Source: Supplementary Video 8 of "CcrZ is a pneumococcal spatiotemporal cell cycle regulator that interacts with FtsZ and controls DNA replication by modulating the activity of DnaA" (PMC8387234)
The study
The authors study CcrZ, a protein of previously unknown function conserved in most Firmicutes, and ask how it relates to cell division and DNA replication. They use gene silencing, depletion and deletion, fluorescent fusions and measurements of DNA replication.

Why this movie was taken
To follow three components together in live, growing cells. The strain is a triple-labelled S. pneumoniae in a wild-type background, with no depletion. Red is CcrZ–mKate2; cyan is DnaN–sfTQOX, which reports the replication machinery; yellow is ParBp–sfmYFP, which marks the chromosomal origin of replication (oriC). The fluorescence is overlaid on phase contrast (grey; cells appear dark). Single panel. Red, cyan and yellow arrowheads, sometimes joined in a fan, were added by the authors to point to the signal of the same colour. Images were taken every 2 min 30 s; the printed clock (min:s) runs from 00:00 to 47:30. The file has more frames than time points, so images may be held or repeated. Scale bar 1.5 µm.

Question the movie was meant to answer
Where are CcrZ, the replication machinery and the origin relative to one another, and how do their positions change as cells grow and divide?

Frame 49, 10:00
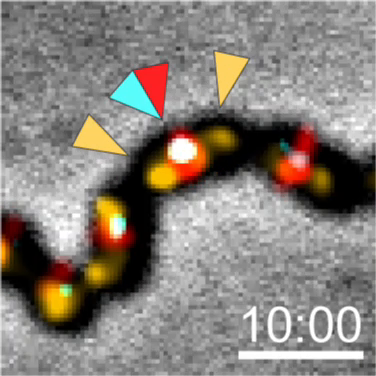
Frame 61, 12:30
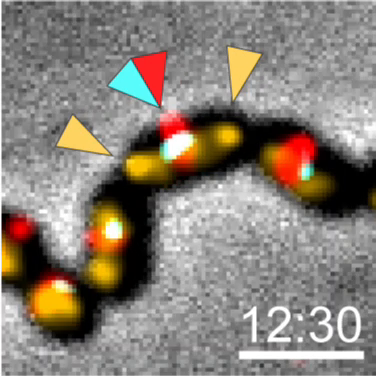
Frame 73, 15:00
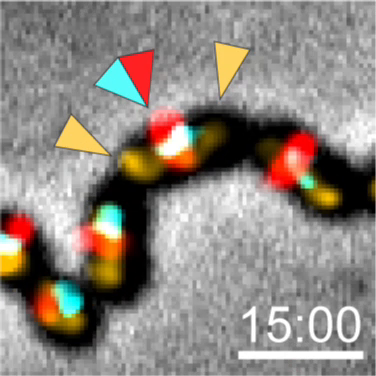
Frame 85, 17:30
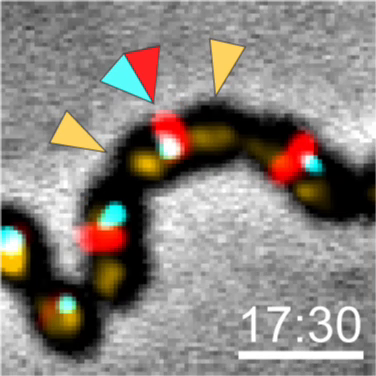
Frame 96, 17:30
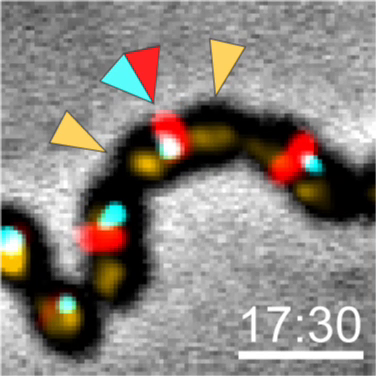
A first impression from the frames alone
DnaN sits beside an unsplit origin for about 15–20 min before copies clearly separate. Frames: the lower left-end cell has DnaN at its origin from 07:30 but two ParBp lobes only at 22:30. The edge daughter has DnaN by 15:00 and clearly separated ParBp by 32:30. The central cell's left daughter has DnaN at its origin from 27:30–30:00 and a faint second ParBp signal only at 47:30. Established knowledge: oriC is copied first, so two copies should exist soon after initiation. Inference: sister origins may stay together for a substantial part of the cycle, or early DnaN at these sites may be a displaced old round, leftover clamps or an idle assembly rather than a new round. Each option would change what a DnaN focus beside CcrZ means. Separation estimates are rough, since the lower cell's lobes merge again at 25:00.

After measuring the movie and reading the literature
Replication marker beside a seemingly unsplit origin
In four of six newborn pneumococci in this one movie, a replication-machinery spot was seen near a chromosome origin that still looked single or nearly so for 10 minutes or more, but the movie cannot tell whether copied origins stayed together or copying had not yet started.

The decisive test is missing: nothing in this movie marks new DNA or counts origins, so the time from true initiation to origin splitting is measured in 0 of 6 cells. A second test, on my own first explanation, came out mostly against it.

The origin is copied first, so two origins should exist soon after a round begins. The reader saw DnaN by one apparent origin for 15–20 min. In 4 of 6 daughters of this single movie I find DnaN for 10 min or more without a secure split of ParB: edge, central-left, right-hand upper and, with DnaN flickering, central-right. Only the edge cell passes from compact to clearly double in view, 12.5–17.5 min after DnaN is first seen. The lower cell's split at 22:30 is not secure: saturated cyan hides yellow, and a cyan patch over one spot makes a false gap in three of four tests. Its origin signal is broad from 12:30–15:00, clean at 30:00, then single-peaked again. The last daughter is followed too briefly.

The clock itself is doubtful. In central-left DnaN did not appear at 27:30; one focus slid over from the mother's mid-cell between 17:30 and 30:00, before CcrZ arrived at 32:30. I infer that it begins as the finishing round. This was seen in one daughter of six; in right-hand upper DnaN appeared without a visible track, which speaks against relocation as the general rule.

I tested whether sisters merely drift apart below the 0.30–0.40 µm limit. The central mother's 0.025–0.035 µm/min predicts widths of 0.40–0.66 µm after 12.5–15 min. The edge cell widens so; central-left, central-right and right-hand upper do not, and lower is unclear: 1 of 5. So either replication begins well after DnaN is seen, or sisters are held together. I favour a late or unknown start, without proof. Against holding, central-left widens briefly at 37:30 and 42:30.

The paper says origins segregate 'rapidly' after initiation. Fig. 6b shows DnaN and oriC overlapping in small cells and at the quarters of the largest, and Fig. 6d shows one cell whose new sites hold DnaN and essentially one oriC for about 10 min. The same track starts with a split within 5 min, which favours the authors. So the pattern is plotted but not discussed.

Delayed sister separation is established in E. coli, about 10 min and longer at oriC. What is left is a small, one-movie observation in some pneumococci. No other movie carries these labels. Copy number beside origin foci would decide.

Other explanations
1. Slow drift below resolution (about 25%). My earlier favourite, tested and mostly not supported. Resolved sisters in the central mother part at 0.025–0.035 µm/min, which predicts FWHM 0.40–0.55 µm at 12.5 min and 0.48–0.66 at 15 min. Edge fits (0.023 µm/min over its first seven points). Central-left (0.005), central-right (0.003) and right-hand upper (−0.008) do not; lower (0.009) is inconclusive: 1 of 5 evaluable daughters. The second mother's speed was also unstable (0.007 µm/min). It survives if initiation comes later than DnaN.
2. True sister-origin cohesion after initiation (about 20%). For: flat ParB width for 12.5 min with CcrZ and bright DnaN in central-left; Fig. 6b,d. Against: transient widening there; no copy number.
3. Display or label effects alone (about 10%): saturated cyan, deconvolved images, tilt, border, ParB clustering, a second dnaN copy. A contributor for certain; cannot alone explain edge widening from 0.21 to 0.66 µm.

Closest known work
Nearest opened: PMC3749930, E. coli sister cohesion, about 10 min at most sites and longer at oriC, with sisters within about 230 nm. Same: copied loci look single for many minutes. Differs: measured with copy number, SeqA and Topo IV mechanism. Left as new: only that a DnaN-beside-single-ParB interval of 10 min or more can be seen in some pneumococci.
PMC3919155 (opened): condensin-depleted B. subtilis, unsplit ParB hiding copies; mutant.
PMC3778016 (opened): Myxococcus ParB splits 10 min after division; DnaN-to-split interval not found in the passages read.
PMC5293282 (opened): DnaN time-lapse in E. coli and B. subtilis; no origin split timing in the passages read.
PMC12014288 (opened): pneumococcal DnaX migrates to new septa. PMC11500499 (opened): RocS. PMC6275241 (opened): review; no delay in the passages read.
PMC8387234: source. Its ref. 25 was not found; an id tried from memory (PMC5530708) is not in the open collection, so an earlier pneumococcal measurement cannot be excluded.

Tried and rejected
Slow sub-resolution drift as the main cause: predicted widening seen in 1 of 5 evaluable daughters, so demoted. Peak-and-dip counting under saturated cyan: false gaps in 3 of 4 single-spot tests. Second mother as a speed reference: unstable. Phase-outline areas jump (0.23–0.73 µm² for one cell), so used only as a hint of rotation. The automatic DnaN track of central-left lost the focus at 35:00, 40:00 and 42:30, where it is visible by eye. Some early 'two peaks' in the lower cell (07:30, 10:00) include a neighbour. Matching Fig. 6d to a cell here: not established. Copy number from ParB brightness: not usable, the display saturates.

